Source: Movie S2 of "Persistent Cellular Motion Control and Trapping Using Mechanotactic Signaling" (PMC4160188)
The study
The authors place vegetative wild-type Dictyostelium discoideum AX2 cells on the hydrophobic plastic floor of a microfluidic channel, apply weak shear flow whose direction can be reversed within one second, and track how single cells move.

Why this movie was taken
It is one of three tests of a preset sequence of flow signals. Phase contrast, no fluorescent marker; extracellular calcium 3 mM. Bottom: the observation area, with a red arrow above it for the flow (stimulus) direction and a clock (0 to 2093 s; frame interval for this movie not stated). Scale bar 50 µm. Top, three graphs against time, each with a moving circle marking the current time: left, the displacement the authors wanted (green); middle, the imposed shear stress (red); right, the measured displacement of the cell along the flow axis (blue). The shear stress is about 0.18 Pa to the right until roughly 870 s, then alternates rapidly in direction until roughly 1220 s, then is constant to the left. Vertical lines mark these changes.

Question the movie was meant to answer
How does the cell's position along the flow axis change during each phase of the signal, and how does it compare with the desired course?

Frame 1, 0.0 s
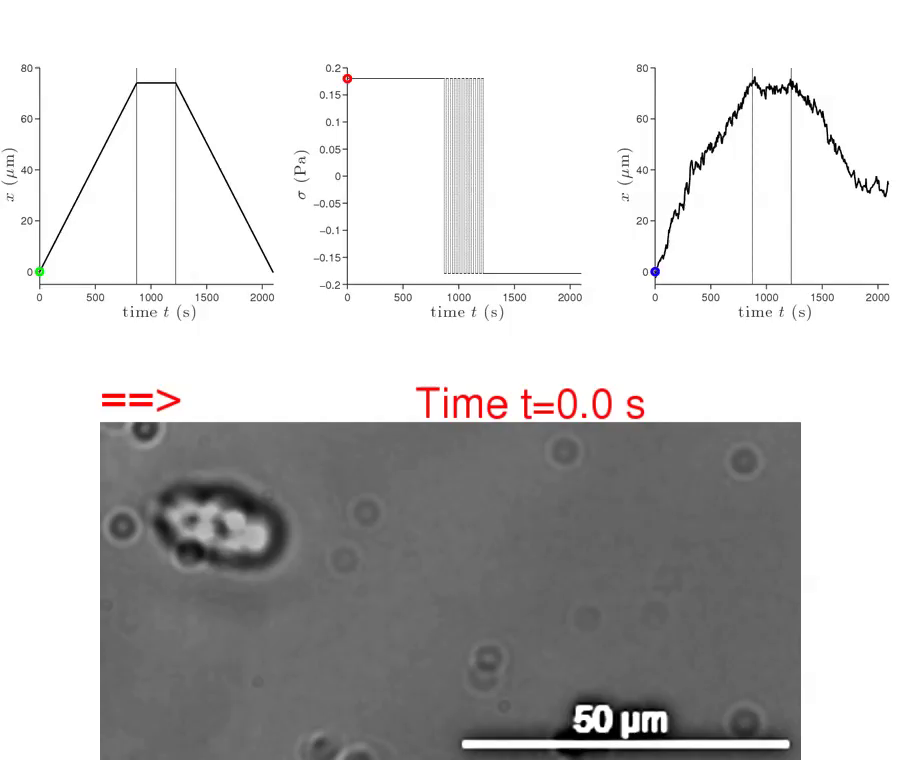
The subject is a single vegetative Dictyostelium amoeba, which crawls by actin polymerisation pushing out pseudopods at its front while myosin II contracts and retracts its rear. Adhesion to the plastic turns that cycle into displacement and keeps the cell from being washed away. Flow drags tangentially on the cell, and in other work on Dictyostelium such shear biases where the actin-rich front forms, with external calcium contributing to the response. After a reversal, those cells need on the order of tens of seconds to dismantle one front and build another.

The protocol tests whether this slow repolarisation can be used to steer: steady shear to drive the cell along, rapid alternation to hold it in place, presumably because each push ends before a new front matures, then opposite shear to bring it back. The measured trace, drawn in advance, shows net movement with the flow at first and an incomplete return.

At 0 s, with 0.18 Pa directed to the right, the cell is attached and elongated, about 20 by 12 µm, its long axis lying nearly along the flow. It has open substrate downstream. Its downstream end is broad and smooth, with no distinct pseudopod, so one frame cannot establish which end leads. The granular interior probably reflects vacuoles and other organelles.

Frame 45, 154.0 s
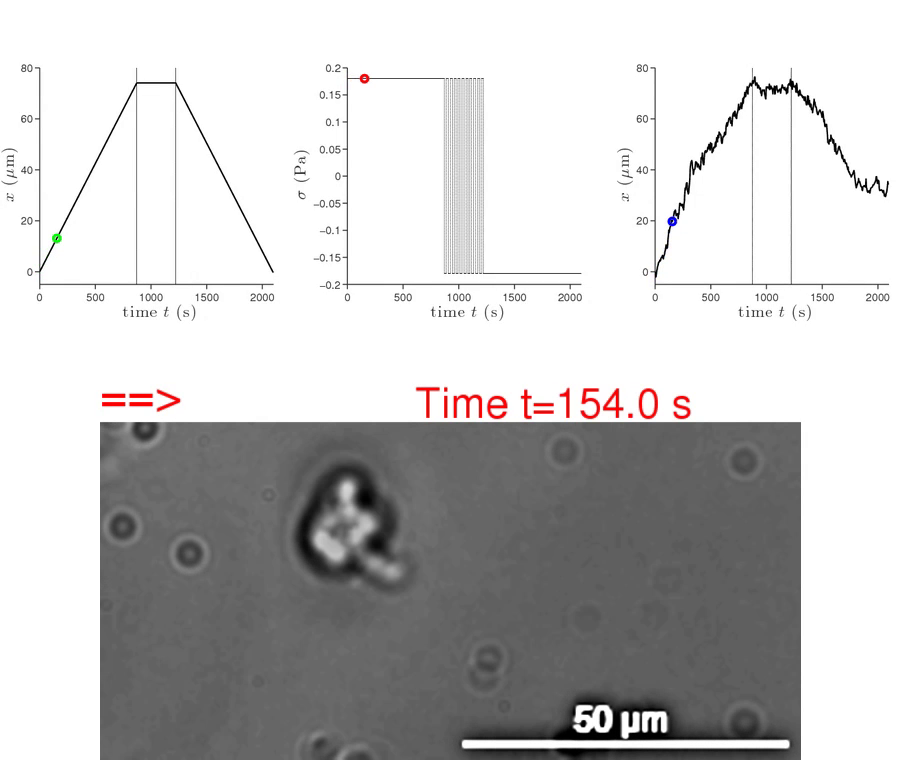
The amoeba is now crawling with the flow, and its downstream end is clearly the front, which the first frame could not show. Its body has advanced about 20 µm in 154 s, ahead of the desired 13 µm, passing specks that stay fixed on the substrate. The rear draws up from the start, but the first pseudopod is given up, so most of the net gain comes after about 77 s, fastest between 112 and 129 s.

The front is rebuilt repeatedly. By 52 s the cell pushes out an oblique downstream pseudopod, which grows to about 11 µm, narrows to a bent knob by 77 s and is gone by 84 s. A blunt lobe straight downstream follows at 91–98 s. After another compact pause at 112 s, one lobe leans toward the first flank at 122 s and another toward the opposite flank by 129 s; this second one narrows to a slender process, while a lobe points across the flow at 154 s. Actin polymerisation probably drives these extensions, and myosin II contraction probably draws in the rear.

This cycling favours active crawling over passive sliding, although drag may assist. The shear seems to bias where fronts arise or survive without dictating each one; without a no-flow period, spontaneous persistence remains possible.

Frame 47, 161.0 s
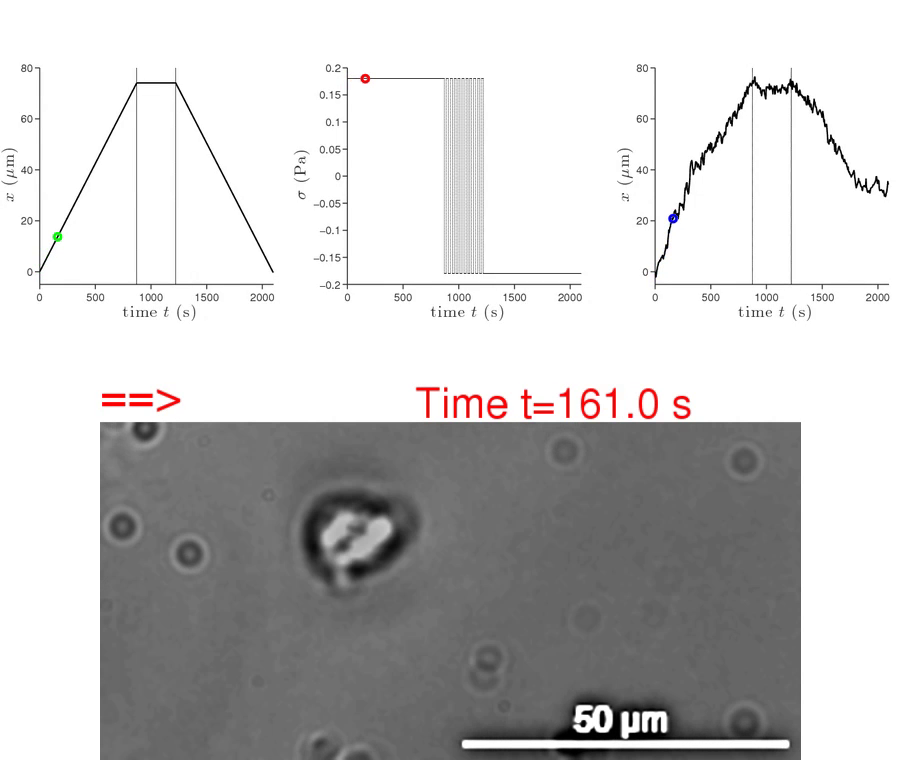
The amoeba is abandoning one front and starting another, still on its downstream side. It pulls in the slender oblique pseudopod, about 6 µm long at 154 s, to a short knob by 157.5 s, and the lobe pointing across the flow also retracts, leaving the body rounded. By 161 s the cell has a low, broad, organelle-poor rim at its downstream edge, toward the flank opposite the slender protrusion. This is probably a new actin-filled pseudopod that the granular cytoplasm has not yet entered.

A small stub now sits on the old protrusion's flank, slightly upstream of mid-body. It lies 4–5 µm upstream of where the knob was 3.5 s earlier, while the body moved about 1 µm the other way. A remnant still gripping the plastic would have stayed put, so this is either an unattached remnant swept back along the flank as the cell turned or a separate small protrusion.

The body gains only about 1 µm, so these seconds mainly reshape the front. Shear was constant throughout, so the switch arises within the cell, perhaps through competition between fronts. The slender extension may have gripped the plastic poorly, but adhesion is not visible here.

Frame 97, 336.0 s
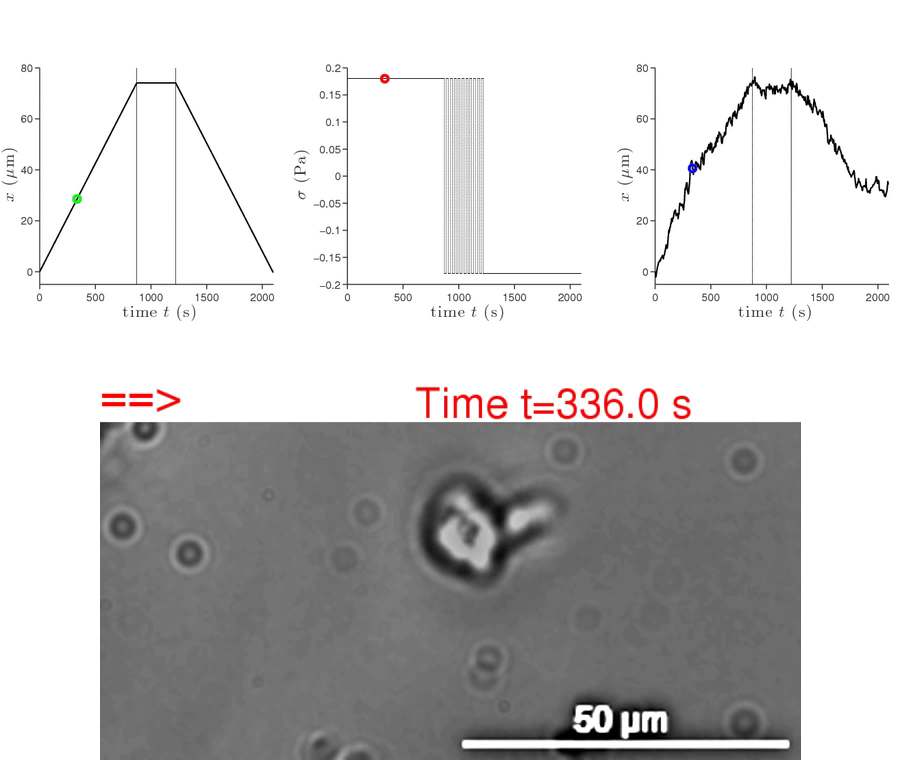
The amoeba keeps crawling downstream by extending and rounding up, but the ground it keeps does not simply follow its longest fronts. The rim seen at 161 s grows into a broad oblique front by 164–178 s, adding about 3 µm before the cell rounds at 189 s. The cell then extends to both flanks at 192–206 s and sends two pseudopods downstream, at 217–224 and 231–241 s; these leave the rear only about 2 µm ahead.

The larger steps follow. At 252–262 s the cell stretches across the flow, even bulging upstream at 255 s, and its rear then jumps about 7 µm, probably through myosin II contraction releasing old contacts. A long, nearly straight pseudopod at 276–287 s fails: it thins and its tip retreats about 7 µm within 10 s, while the rear gains only about 2 µm. A thicker extension from 311 s does better, with the rear following about 4 µm by 322 s. By 336 s this extension has narrowed at its neck and its tip has pulled back about 4 µm.

The oblique downstream fronts lean mostly toward one flank, fitting a flow bias plus persistence from one front to the next. The body gains about 20 µm, reaching 40 µm against the desired 28 µm: constant shear biases direction, while stepping success probably sets the speed.

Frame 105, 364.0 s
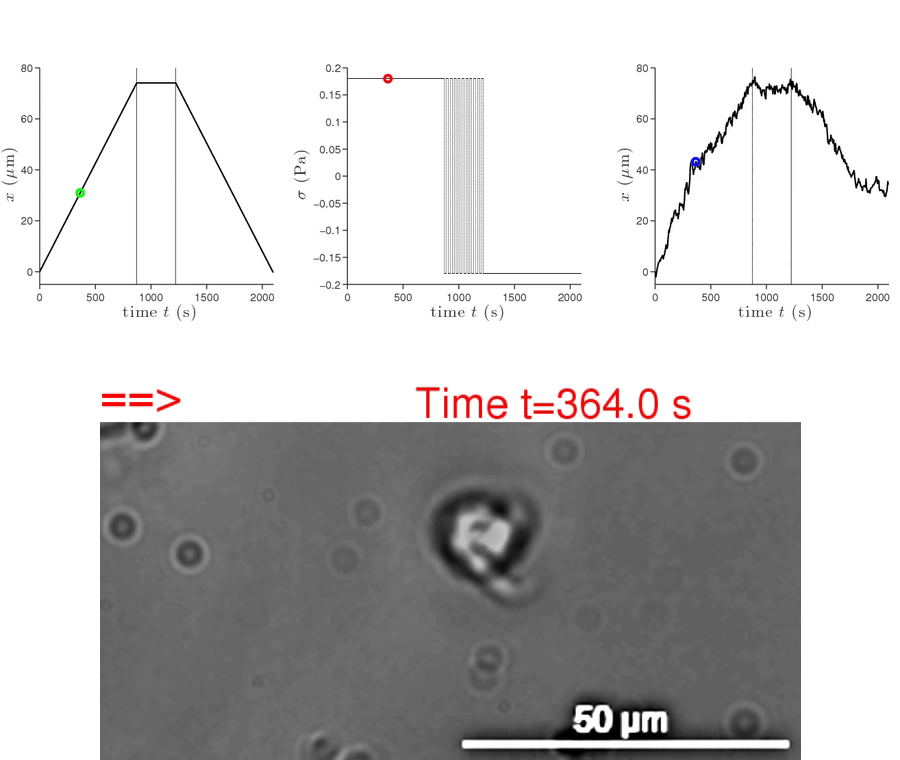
The amoeba has shifted its leading extension to the other flank, and only the shifted one seems to earn ground. The narrow-necked pseudopod thins and swings from oblique to straight downstream by 339.5 s, leaving a faint thin process by 346.5 s while the cell makes no net progress. That mobility suggests it was poorly anchored. Flow could turn a loose extension downstream, but not past the flow axis, so the process growing toward the opposite flank by 353.5 s needs active reshaping: either its base migrated around the cortex or a new pseudopod took over.

From 353.5 to 364 s that tip nearly holds its place while the body draws about 2 µm downstream and the process thickens, as expected if it grips the plastic and myosin II contraction pulls the body in. A thin rim on the downstream side, away from this process, may be the next front.

The flank persistence suggested earlier has now broken, though the downstream bias remains: about 43 µm measured against 31 µm desired.

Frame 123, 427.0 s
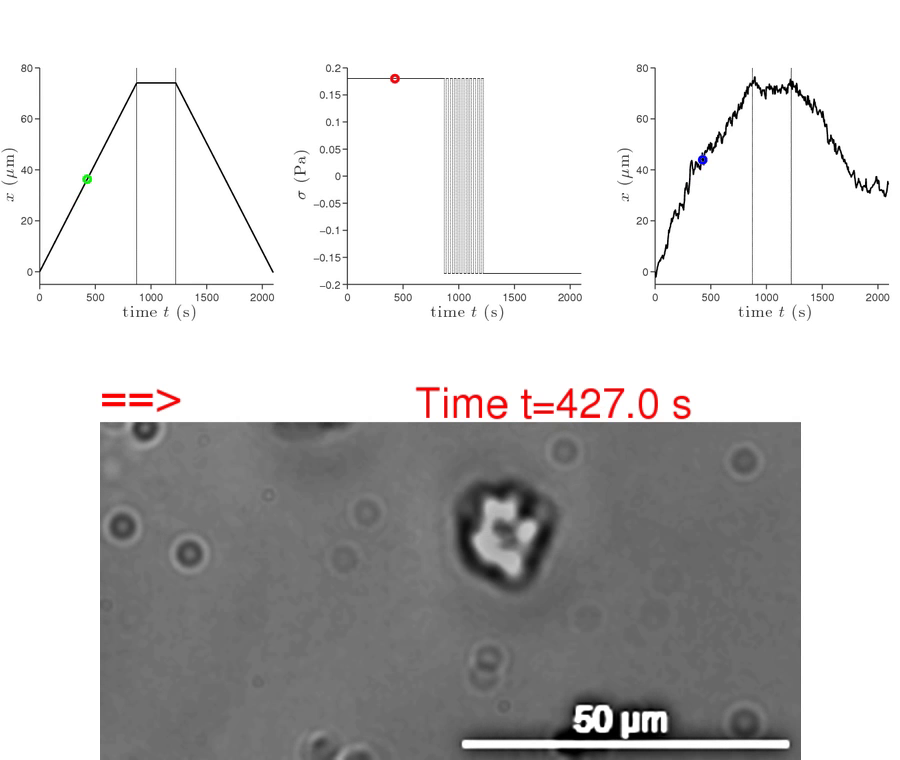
The amoeba spends most of this interval trying fronts that do not last, then gains ground with one. By 374.5 s the process I thought had gripped has shrunk to a faint cap, and a protrusion rises from the opposite flank, nearly across the flow; this fits the thin rim as the next front. By 385 s the leading extension points straight downstream, but it shortens by 395.5 s and the cell is round at 406 s. The rear shows no lasting advance until then, and measured displacement slips from 43 to about 40 µm, so my claim that the 364 s process was earning ground was too strong.

A thick oblique pseudopod filled with granular cytoplasm then extends by 416.5 s. Its tip partly retracts, but the rear ends about 3 µm ahead by 427 s, probably through firmer adhesion and myosin II contraction. Drag may assist, yet the stalls under unchanged shear suggest that front success limits speed. The cell's lead over the desired course falls from about 12 to 8 µm.

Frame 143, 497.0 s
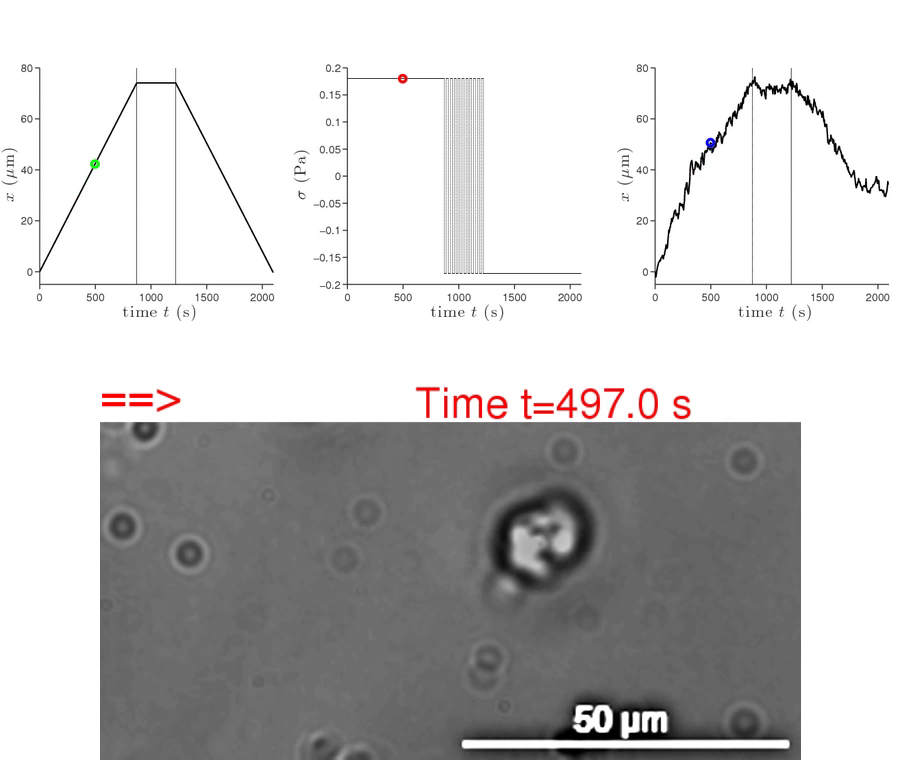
The amoeba regains steady downstream progress, switching the lead between the lobes of a split front. It first stretches across the flow by 437.5 s and slips back about 2 µm, then withdraws the cross-flow extension. By 451.5 s it has jumped about 4 µm downstream, the fastest gain here. Myosin II contraction releasing old contacts, helped by drag, is a likely cause.

By 462 s two granule-filled lobes flank a cleft on its downstream side. Dictyostelium often splits pseudopods, although a macropinocytic cup, common in AX2, could look similar. The lobe on one side extends into an oblique point by 469 s while the other sinks into the body. By 476 s two lobes flank a cleft again, and the lead then passes to the other side: the oblique lobe is drawn in and its partner extends almost straight downstream at 479.5–486.5 s. Its tip then nearly holds while the rear draws up 1–2 µm, suggesting grip. The small rear stub at 497 s could be a trailing remnant or a new upstream protrusion.

Displacement rises from about 44 to 50 µm, matching the desired rate and keeping the lead near 8 µm. The early sideways excursion again shows that shear biases fronts without dictating them.

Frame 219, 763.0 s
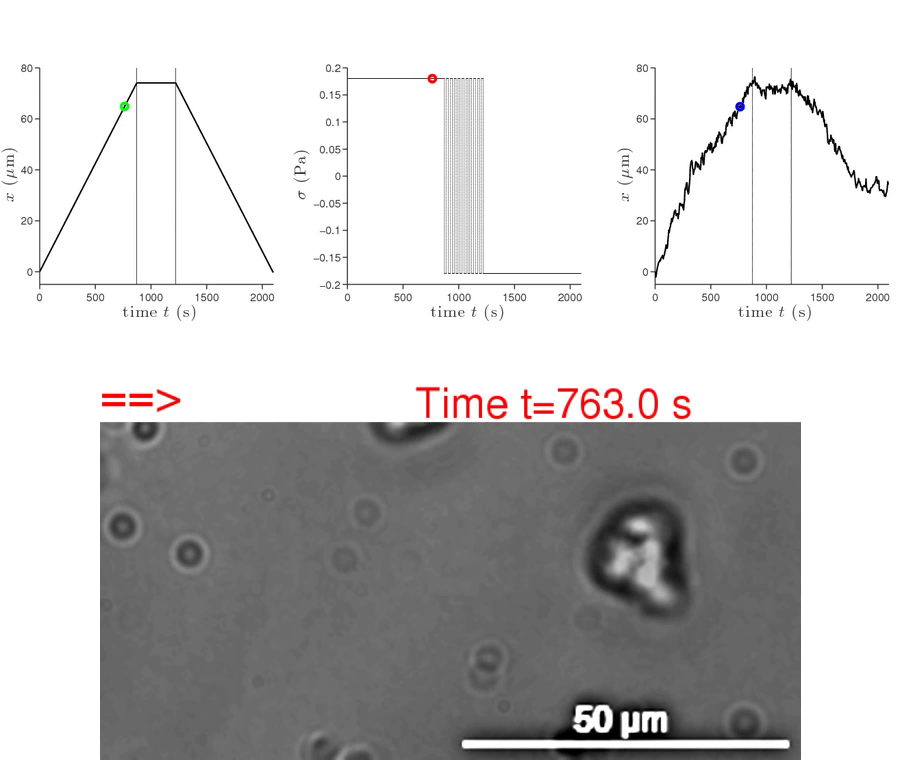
The amoeba keeps crawling downstream, but slowly and in steps: it gains about 14 µm in 266 s while the desired course gains about 22, so its 8 µm lead is gone and both now stand near 64 µm. Shear is unchanged, so the slower pace probably reflects the cell's own front cycle or grip.

The cell first slips against the flow. Its rear stub grows into a pale upstream protrusion by 500.5–507.5 s, which then nearly holds its place while the body draws back about 2–3 µm and absorbs it by 525 s. Drag opposes this movement, so the protrusion was probably a brief competing front that gripped. A downstream front at 563–577 s turns oblique by 584.5 s and is withdrawn, and the cell then extends toward one flank at 605.5 s, with little net gain by 630 s. The fastest advance follows: between 630 and 640 s the rear jumps about 5 µm behind a short front, and the gain is kept, so broad, short fronts may suffice.

By 763 s a new pseudopod points steeply toward the opposite flank, its sideways angle showing again how loose the flow bias is.

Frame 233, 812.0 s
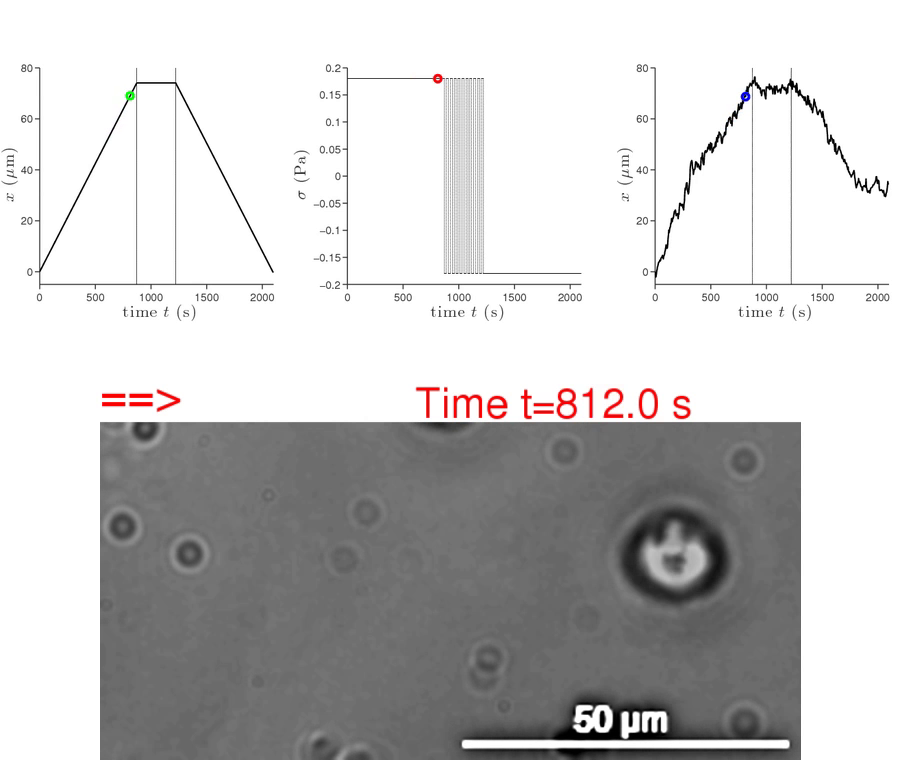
The amoeba quickly abandons its steep sideways front and advances by a short, broad one. By 770 s it has pulled the pseudopod into the body, and at 780.5 s it is a compact oval with little net gain. By 787.5 s it has a blunt, wedge-shaped front pointing almost straight downstream, and measured displacement has risen about 3 µm in 7 s. The wedge rounds off by 794.5 s without the gain being lost, and the rear then draws up, ending about 5 µm ahead of its 763 s position. This supports the earlier idea that broad, short fronts can suffice, probably because wide contact gives myosin II contraction something to pull against; drag may help.

Measured and desired displacement both stand near 69 µm. At 812 s the cell is rounded, with no visible front, and its strong phase contrast suggests a thicker body, perhaps with less substrate contact. Earlier rounding gave way to new fronts, so this is probably another pause between them.

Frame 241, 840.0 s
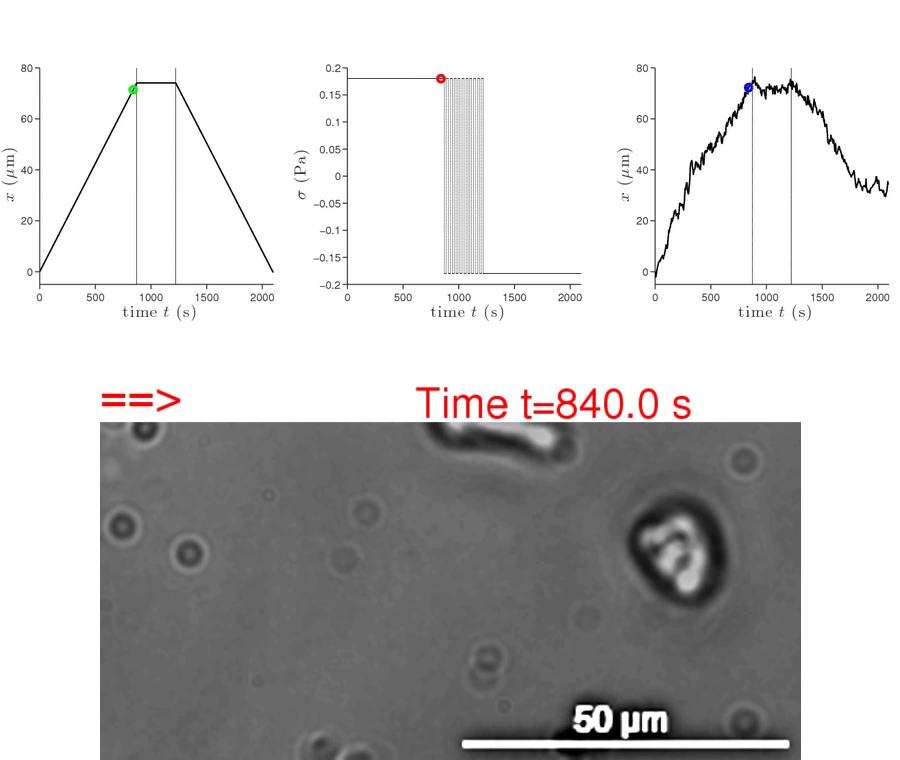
The amoeba ends the pause seen at 812 s by trying one front downstream, then reorganising across the flow. Within 3.5 s its downstream edge becomes angular, and by 822.5 s it has pushed out a short point, about 3 µm beyond the old edge. This shrinks to a faint knob by 826 s and is gone by 829.5 s, probably because its actin network disassembled before it anchored firmly. The rear meanwhile draws in about 1 µm.

By 836.5 s the cell is elongated across the flow, and at 840 s granular cytoplasm fills a broad lobe pointing toward one flank, while the upstream edge bulges partly back. The measured trace rises to about 72 µm, matching the desired course, but the body outline shows only about 1 µm net advance, so much of that rise may be shape change.

A second amoeba, partly in view at the border since before this interval, stretches along the flow at 833–840 s. That shape fits a shared flow axis, but with only its edge visible its direction of crawling cannot be judged.

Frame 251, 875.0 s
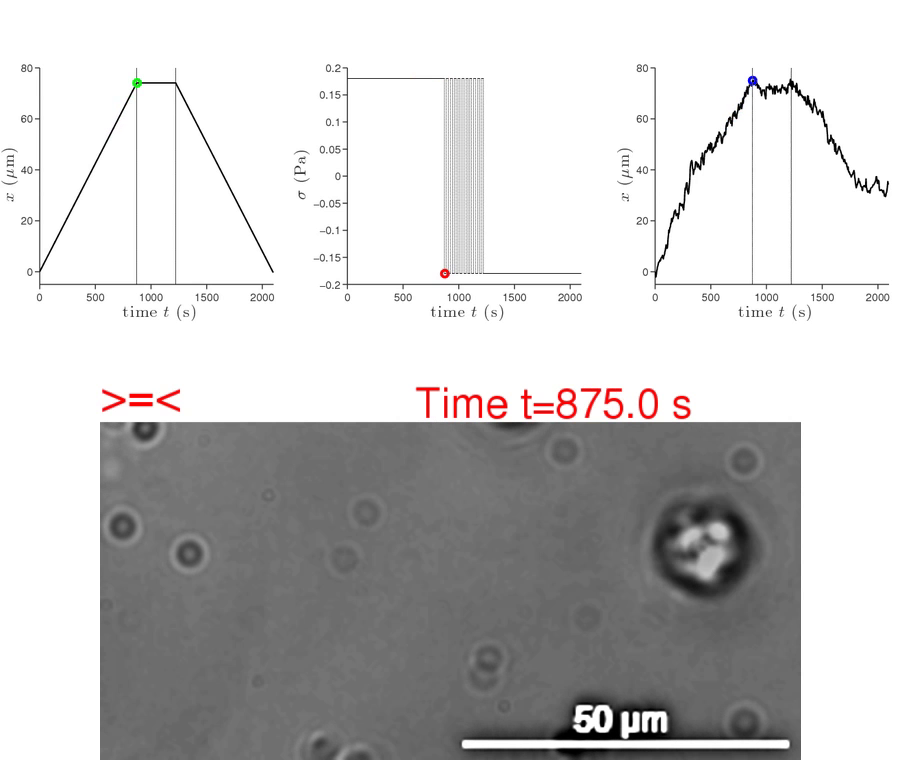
The amoeba completes one last downstream step under steady shear and rounds up as the alternating flow begins. Its sideways lobe gives way to a granule-filled wedge by 847 s, then a short, nearly straight downstream front by 850.5 s, moving the leading edge about 4 µm while the rear stays put. At 857.5 s that front is blunt and notched, perhaps splitting. It then pulls back 1–1.5 µm as the rear begins to draw in, and by 875 s the whole rounded body sits roughly 3–4 µm ahead of its 840 s position. Some grip plus myosin II contraction probably secured this gain.

The first phase thus ends on target, about 75 µm measured against 74 desired. The shear now points left, but the cell was already compact at 864.5–868 s, so its rounding cannot be credited to the reversal. With no clear front on either side and at most seconds of reversed flow, repolarisation has not visibly started.

